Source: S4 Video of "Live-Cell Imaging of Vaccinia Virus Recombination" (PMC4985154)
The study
The authors use live spinning-disc confocal microscopy to study when recombination occurs in cells infected with vaccinia virus, which replicates its DNA in cytoplasmic sites called factories. Overlapping parts of a fluorescent reporter gene are placed on the same or on different DNA molecules.

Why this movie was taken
BSC-40 cells (African green monkey kidney) stably expressing EGFP-cro, a fluorescent DNA-binding protein that can label cellular and viral DNA, were co-infected with two viruses at a total MOI of 5. One, pE/L-mCherry(t), carries a promoter and a truncated, non-fluorescent mCherry; the other, mCherry-cro, carries the intact fusion gene without that promoter. The design is that an intact, promoter-driven mCherry-cro gene requires recombination between them. Panels: left, GFPcro and middle, mCherry (both inverted greyscale, darker is brighter signal); right, merge (EGFP green, mCherry red). Images every 5 min; printed clock in h:min, 1:10 to 10:00. Arrows were added by the authors. No scale bar is visible in the supplied frames.

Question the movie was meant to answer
How do the EGFP-cro-labelled structures change over the infection, and does mCherry signal appear, and if so when and where?

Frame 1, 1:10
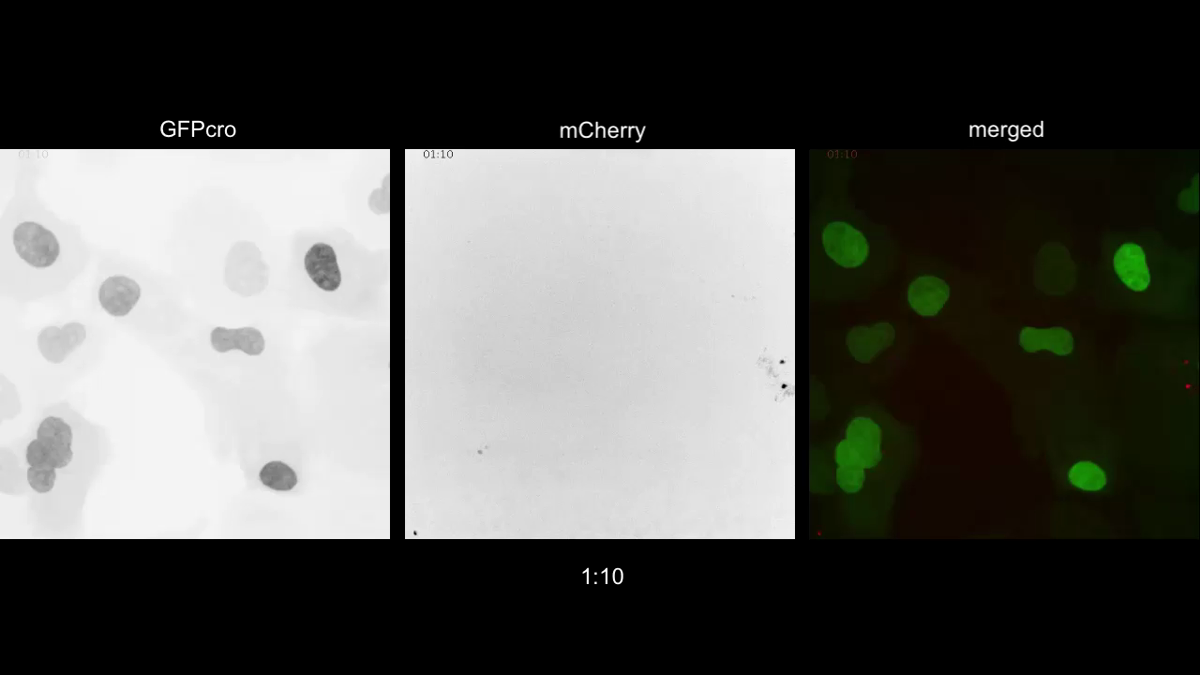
These monkey kidney cells make EGFP-cro, a fluorescent protein that binds DNA with little regard to its source, so it reports host chromatin and, once there is enough of it, viral DNA. Vaccinia is a DNA virus that never needs the nucleus for its genome copying: incoming cores release DNA into the cytoplasm, and virus-encoded enzymes replicate it in factories, each of which, in other work, usually starts from a single infecting particle. Known studies tie poxvirus recombination closely to this replication, with the viral DNA polymerase able to join overlapping ends. Here one virus brings a promoter with a truncated mCherry, the other an intact but promoterless mCherry-cro. Genomes from both must therefore meet in one cell and recombine before a strong, DNA-binding mCherry product is expected.

At 1:10 the infection is still before visible viral DNA accumulation. EGFP-cro sits almost entirely in the nuclei, some of them lobed, with only a faint cytoplasmic haze and no distinct cytoplasmic bodies. Nuclei differ in brightness, probably because cells express different amounts of the reporter. The mCherry channel shows no cell- or factory-shaped signal; its few specks, present this early, are more likely debris or autofluorescence than recombinant product.

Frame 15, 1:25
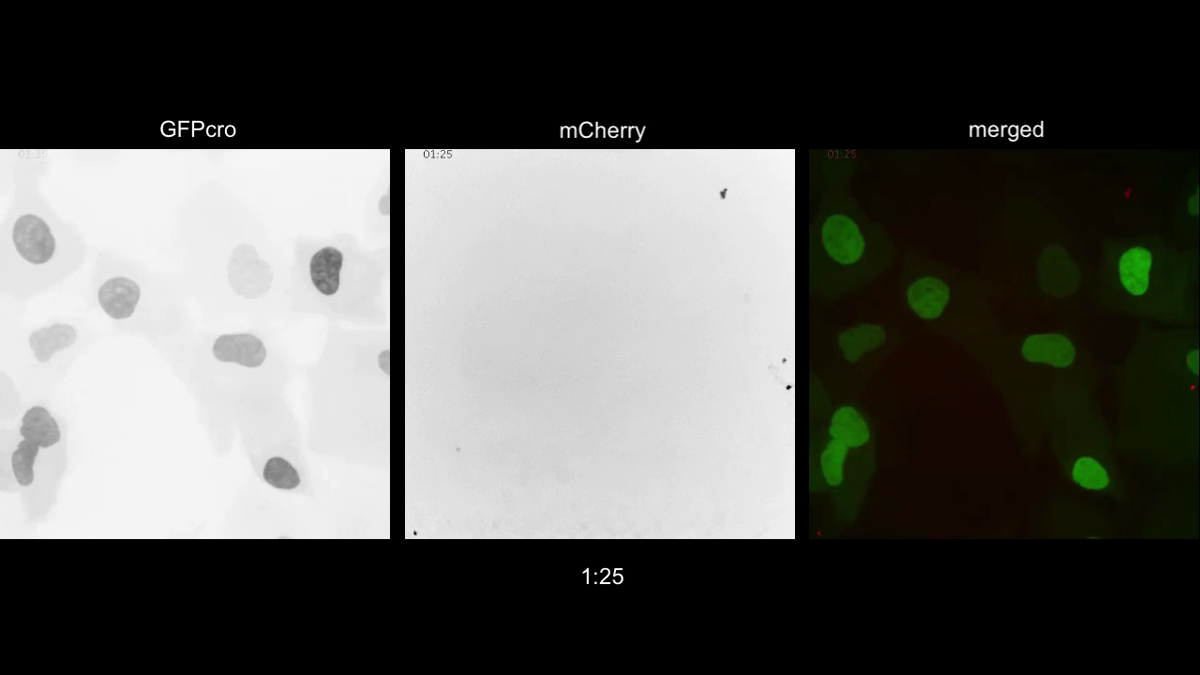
The infection is still before detectable viral DNA build-up. EGFP-cro stays on nuclear chromatin, and no distinct cytoplasmic bodies appear in any cell. In other work, this is when cores in the cytoplasm transcribe early genes, including the DNA polymerase, and uncoat. The few incoming genomes probably offer too little DNA for EGFP-cro to stand out against the haze.

What does change is the shape of the host cells. The dumbbell-shaped nucleus loses its waist over about 15 minutes and becomes a smooth oblong, so it was not dividing. The multilobed nucleus stretches out while its cell draws in the margin facing the open gap. Nuclei yield to cytoskeletal pull, so these changes probably reflect shifting tension as cells move. Vaccinia is known to provoke contraction and migration, but uninfected cells also move, so the cause is open.

mCherry remains absent from cells and nuclei. The new isolated speck, with no matching EGFP-cro structure, is not evidence of recombination.

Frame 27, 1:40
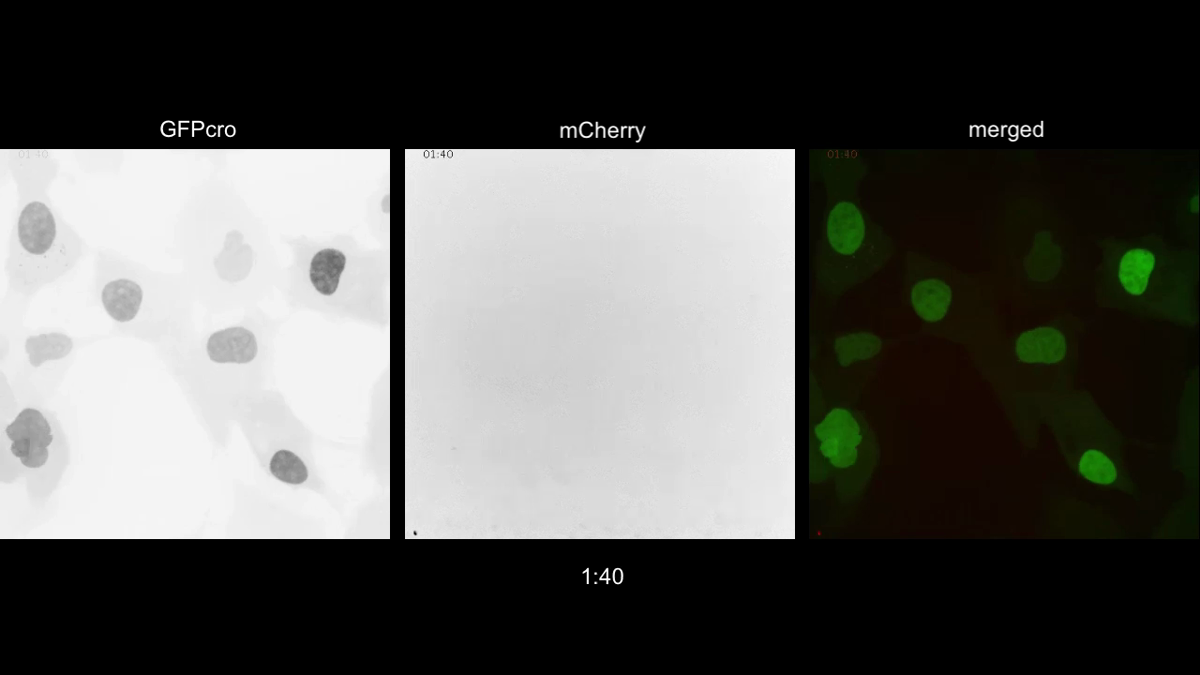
The cells are mainly reshaping themselves, and viral DNA may be just starting to show. Beneath the uppermost nucleus on the left, a few tiny EGFP-cro specks now dot the cytoplasm. They could be small amounts of viral DNA in nascent factories, but they are faint enough that only growth or persistence would confirm this. Elsewhere EGFP-cro remains on host chromatin.

The cell at the right edge pulls back its margin, mostly within one five-minute step, then more slowly, leaving bare substrate beside its neighbours. Such an abrupt start suggests released adhesions under actomyosin tension. Early vaccinia proteins can drive contraction, although ordinary migration would look similar. The stretched multilobed nucleus folds back into a compact cluster by 1:35, so its elongation was reversible deformation rather than division.

No cell makes detectable mCherry. The conspicuous specks vanish while cells stay in place, supporting the debris reading and leaving no evidence of recombinant expression.

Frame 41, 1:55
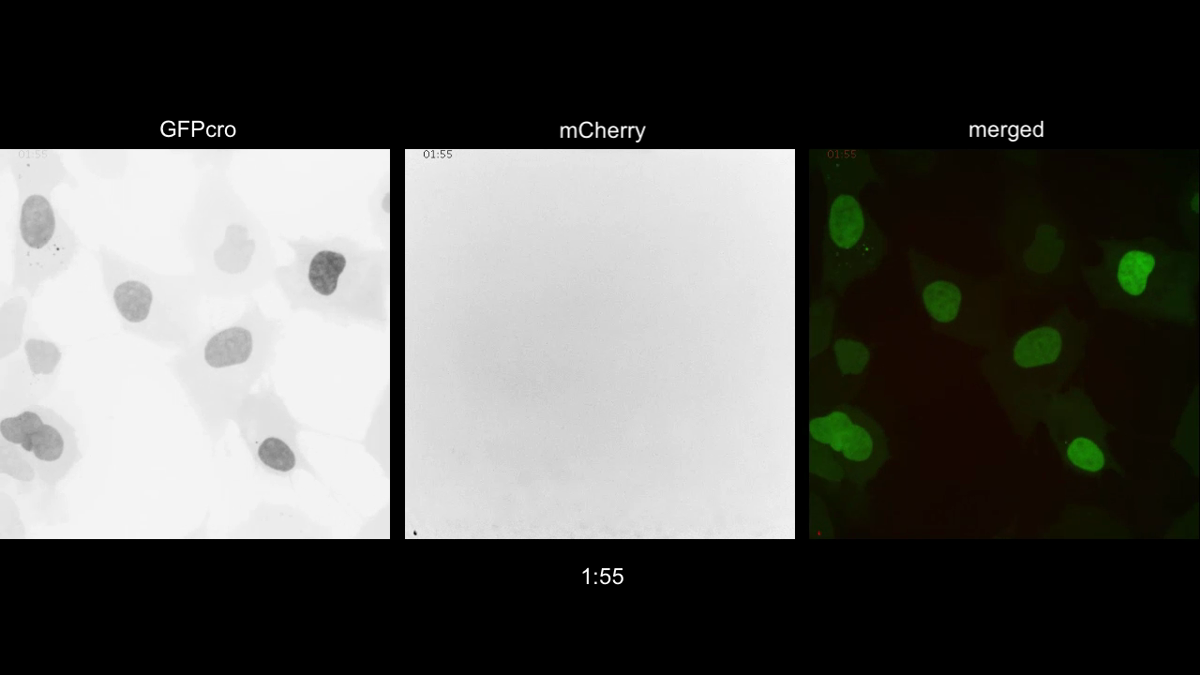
Viral DNA is probably beginning to accumulate in at least one cell. Around the uppermost nucleus on the left, the faint cytoplasmic specks have not faded out: one stands out by 1:50 and is stronger at 1:55, with several others nearby and on the far side of the nucleus. A tiny spot also appears beside the lower-right nucleus, but it has been seen only once. Growth and persistence favour nascent factories, where new DNA gives EGFP-cro more binding sites. Several separate sites would fit several infecting particles, although reporter aggregates or vesicles are not yet excluded. The other cells show no clear factories, so onset is uneven.

The cells keep remodelling. The upper-left central cell draws away from its neighbours, the oblong nucleus tilts, and the multilobed nucleus spreads out again, consistent with continuing cytoskeletal pull.

mCherry shows no recombinant product: a speck at 1:50 has no EGFP-cro partner and is gone by 1:55.

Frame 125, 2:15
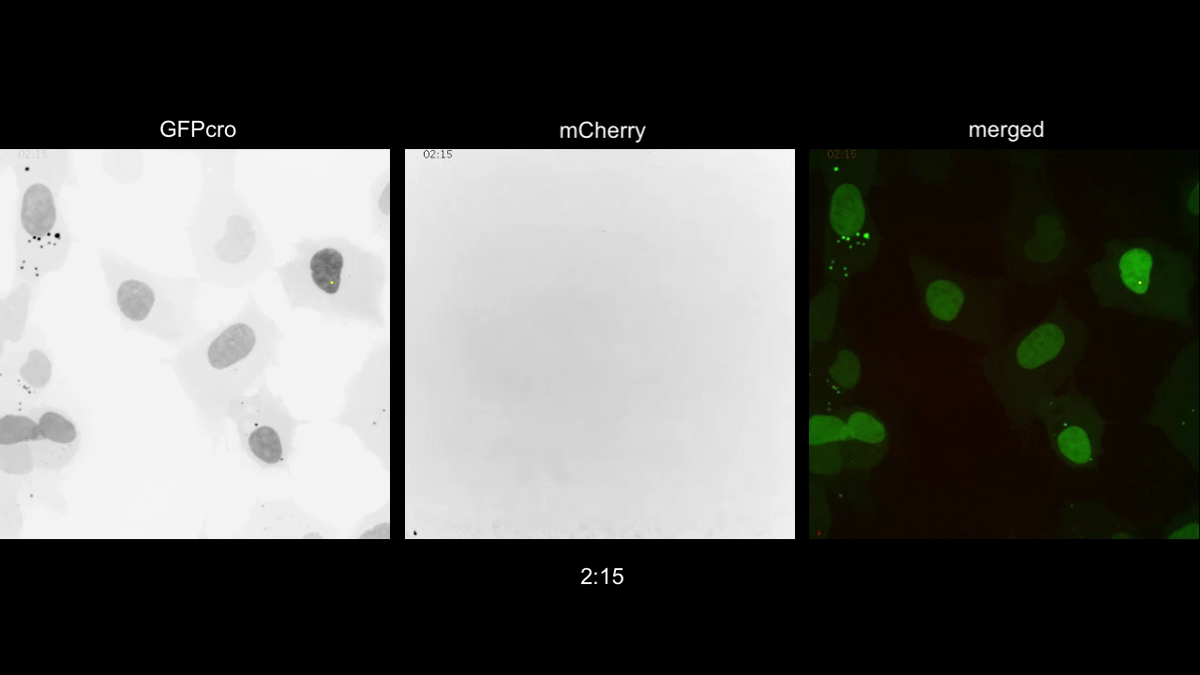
Viral DNA replication is now very probably under way in several cells. Around the uppermost nucleus on the left, the specks have become compact EGFP-cro bodies, already brighter and more numerous by 2:05 and the strongest outshining the nucleus by 2:15. Newly copied DNA would supply the extra binding sites. This sustained growth favours factories over static aggregates. That nucleus and the lower-right one, whose cell also has factories, each lose about 9% of their EGFP-cro signal between 1:55 and 2:15, while the brightest, central and multilobed nuclei barely change. Viral DNA is therefore probably drawing reporter from chromatin, since bleaching should dim them all.

Onset remains staggered. The cell below gains a cluster by 2:10, the spot beside the lower-right nucleus persists and strengthens, and faint specks appear near the multilobed nucleus, whose lobes are pulled apart but stay joined. The brightest cell joins in at 2:10 with one very faint speck beside its nucleus, picked out by the authors' arrow. Multiple separate sites suggest several infecting genomes, which need not have met yet.

No cell makes detectable mCherry. The small mark over the brightest nucleus at 2:15 appears to be annotation: it has no mCherry counterpart, so it is not evidence of recombination.

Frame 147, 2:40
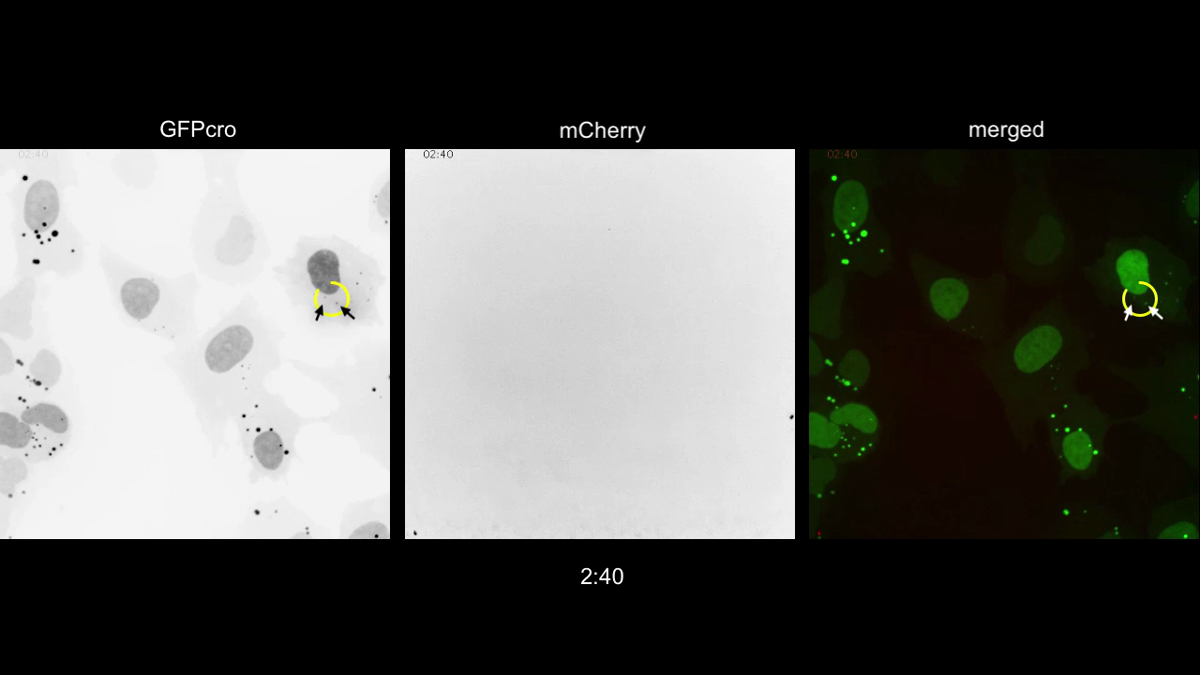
Viral DNA replication is now spreading through most of the visible cells, each on its own schedule. The cell with the lower-right nucleus goes from two or three faint spots to a ring of compact EGFP-cro bodies, some against the nucleus and others farther out. They strengthen steadily from 2:20, as expected if new DNA keeps adding binding sites. Bodies around the uppermost left and multilobed nuclei also grow or multiply.

In the brightest cell, the single faint speck of 2:10 is joined by several more from about 2:20-2:25, and both central cells follow. Because the cell richest in reporter was not the first to show factories and its specks are still faint, staggered detection is not simply a matter of EGFP-cro level; virus dose or the timing of entry and uncoating probably matters. The 2:15 mark was indeed annotation: it grows into a circle, and arrows now single out faint sites below that nucleus, presumably early factories to follow.

No factory shows mCherry. A speck at the right edge persists from 2:25 but matches no EGFP-cro body, so recombinant expression remains undetected.

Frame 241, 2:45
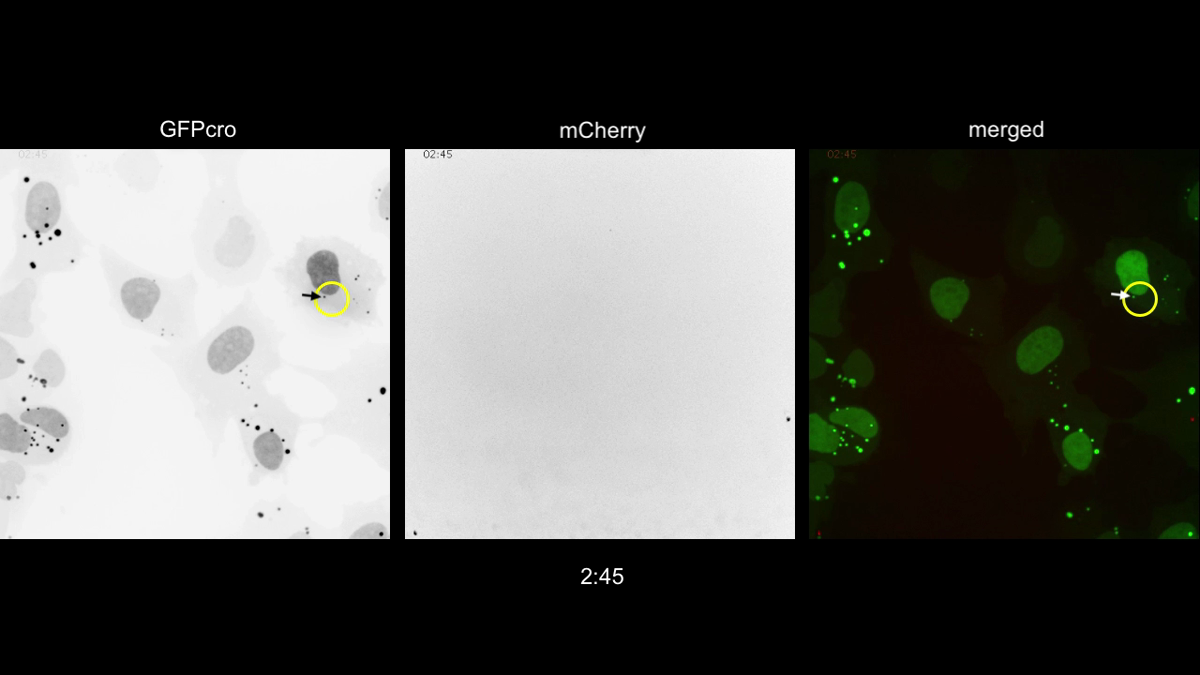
Two small factories in the brightest cell may have just joined. The two EGFP-cro specks below its nucleus at 2:40 are replaced at 2:45 by a single, stronger spot close to where the speck nearer the nucleus lay, and the authors' paired arrows become one. Fusion would put genomes from separate particles in one compartment, where recombination becomes possible if they came from different parental viruses. The contact itself fell between exposures, so one speck could instead have left the focal plane while the other gained DNA.

Other sites in this cell darken, as do those beside the oblong nucleus, consistent with continued viral DNA synthesis. Around the lower-right nucleus, two bodies draw nearer but stay separate, showing that factories shift within minutes, probably through cytoskeletal transport or cytoplasmic flow. A large body also comes into view at the right edge.

mCherry remains absent from every factory, including the possible merged one; the persistent right-edge speck still matches no EGFP-cro body. Even if genomes have now met, recombination, transcription, translation and fluorophore maturation would delay any signal.

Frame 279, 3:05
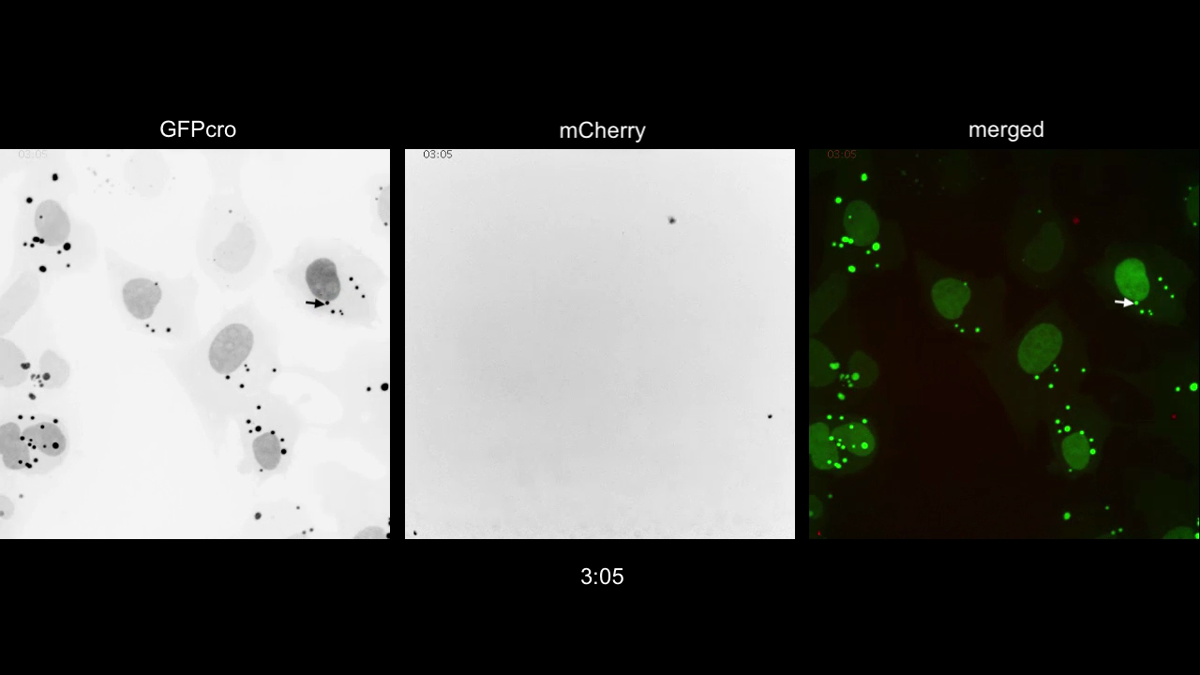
Viral DNA synthesis is now strong enough to turn faint sites into clear factories in the late-starting cells. By 2:55 the upper-left central cell's pale specks have become compact EGFP-cro bodies, and those below the oblong nucleus follow; both sets strengthen further by 3:05. Such parallel growth in separate cells fits rising template number better than a focus shift. A few faint specks now appear beside the dimmest central nucleus, possibly an even later onset.

In the brightest cell, the arrowed body persists and brightens, as a replicating factory should. However, two more bodies now lie nearby, so the earlier fusion remains plausible but unproven: one could be the speck that disappeared. Around the multilobed nucleus, bodies enlarge and rearrange too much between exposures to separate fusion from growth and movement.

No factory makes detectable mCherry. The edge speck has moved and a new one appears at 3:05, but neither matches an EGFP-cro body, so recombinant expression is still undetected.

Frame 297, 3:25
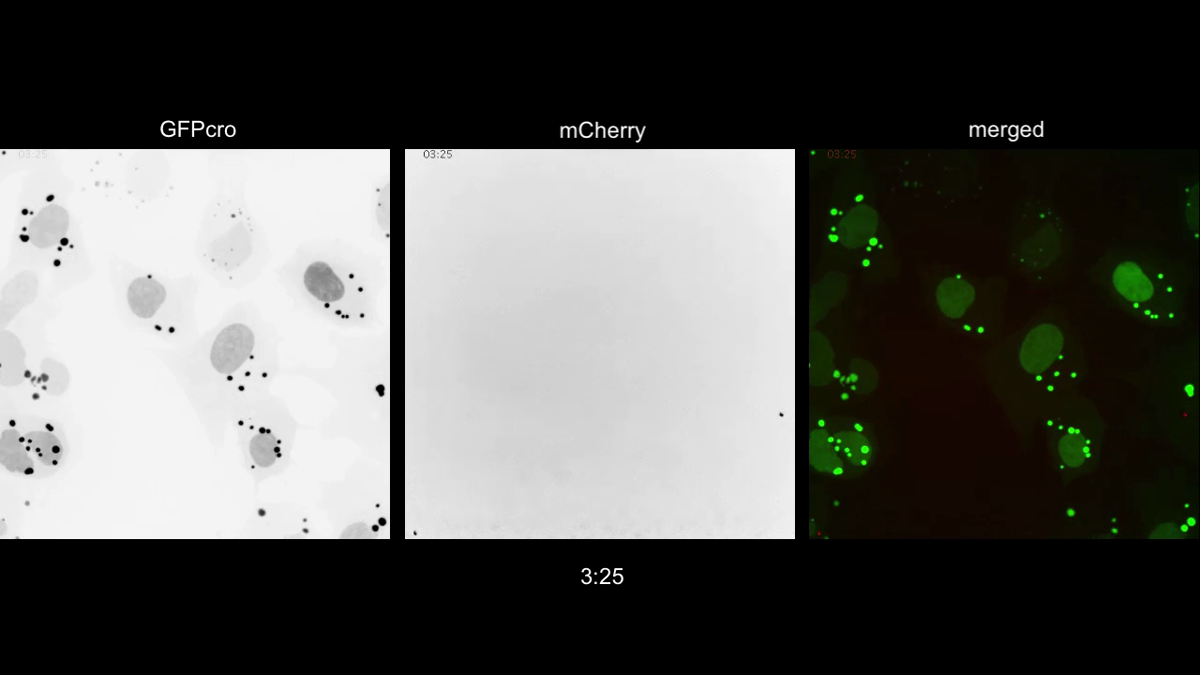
Viral factories are enlarging and being drawn together, which brings separate genome populations into contact. In the upper-left central cell, two small EGFP-cro bodies just below the nucleus stay distinct through 3:10, then appear as one compact body at 3:15. By 3:25 that body looks elongated or double, so the two may be tightly pressed together rather than fully mixed. In other work, factories can collide well before their DNA mixes, partly because ER membrane wraps them. Bodies also pair up around the lower-left nuclei and at the right edge, and crowd the lower-right nucleus, probably through cytoskeletal transport and growth in limited space.

The dimmest central cell now confirms its late onset: its few specks multiply into a scatter around the nucleus, as expected if several incoming genomes have begun replicating.

No factory makes detectable mCherry. The 3:05 and 3:20 specks are transient, and the edge speck still lacks an EGFP-cro partner, so contact has not yet yielded visible recombinant product.

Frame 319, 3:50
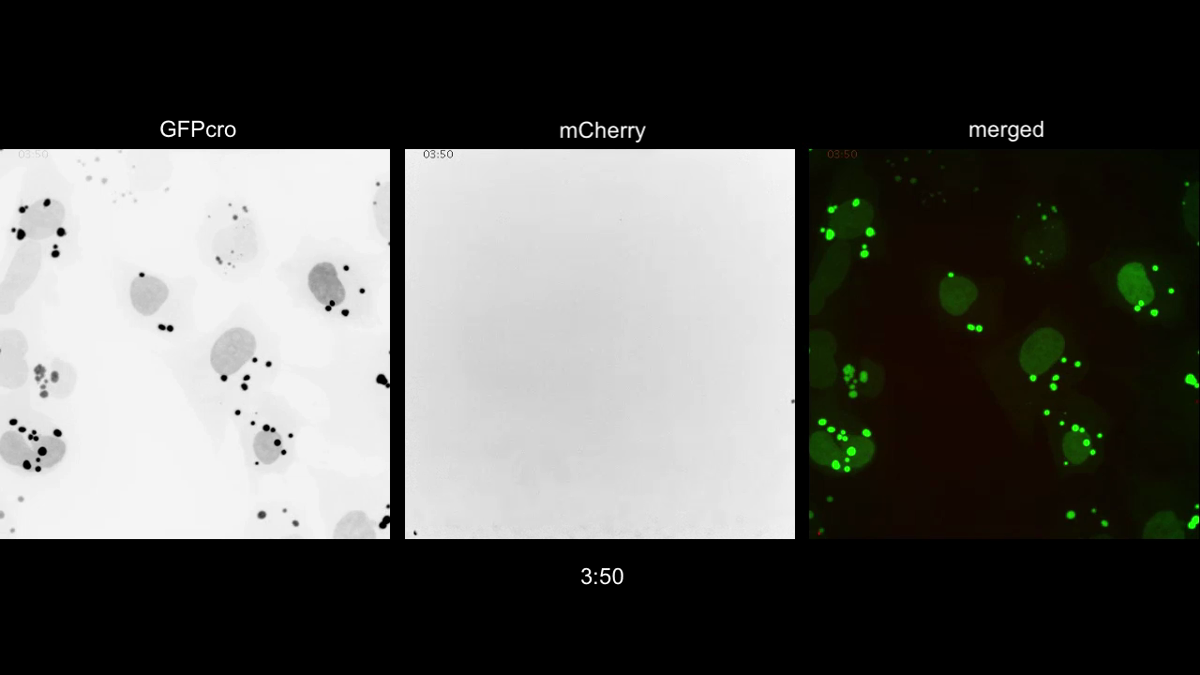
Viral factories are now meeting faster than they are being added, and contact can end in fusion, lingering touch or separation. In the brightest cell, the small pair and its outer neighbour below the nucleus close in by 3:30-3:35 and give way to one larger EGFP-cro body at 3:40, which lasts through 3:50. This persistence favours fusion of two or three factories, although loss of one from focus is possible.

Nearby, two bodies that meet against that nucleus by 3:30 never merge clearly. The upper-left central cell likewise brings two factories side by side without visible mixing. Beside the lower-right nucleus, a touching pair instead drifts apart by about 3:40. Proximity therefore does not guarantee fusion; a membrane barrier like the ER wrapping known from other work is a likely reason.

The dimmest cell's specks strengthen, consistent with continuing viral replication.

No factory shows mCherry, and the unmatched edge speck is leaving the field. Any fusion here is recent, so this absence does not rule out recombination.

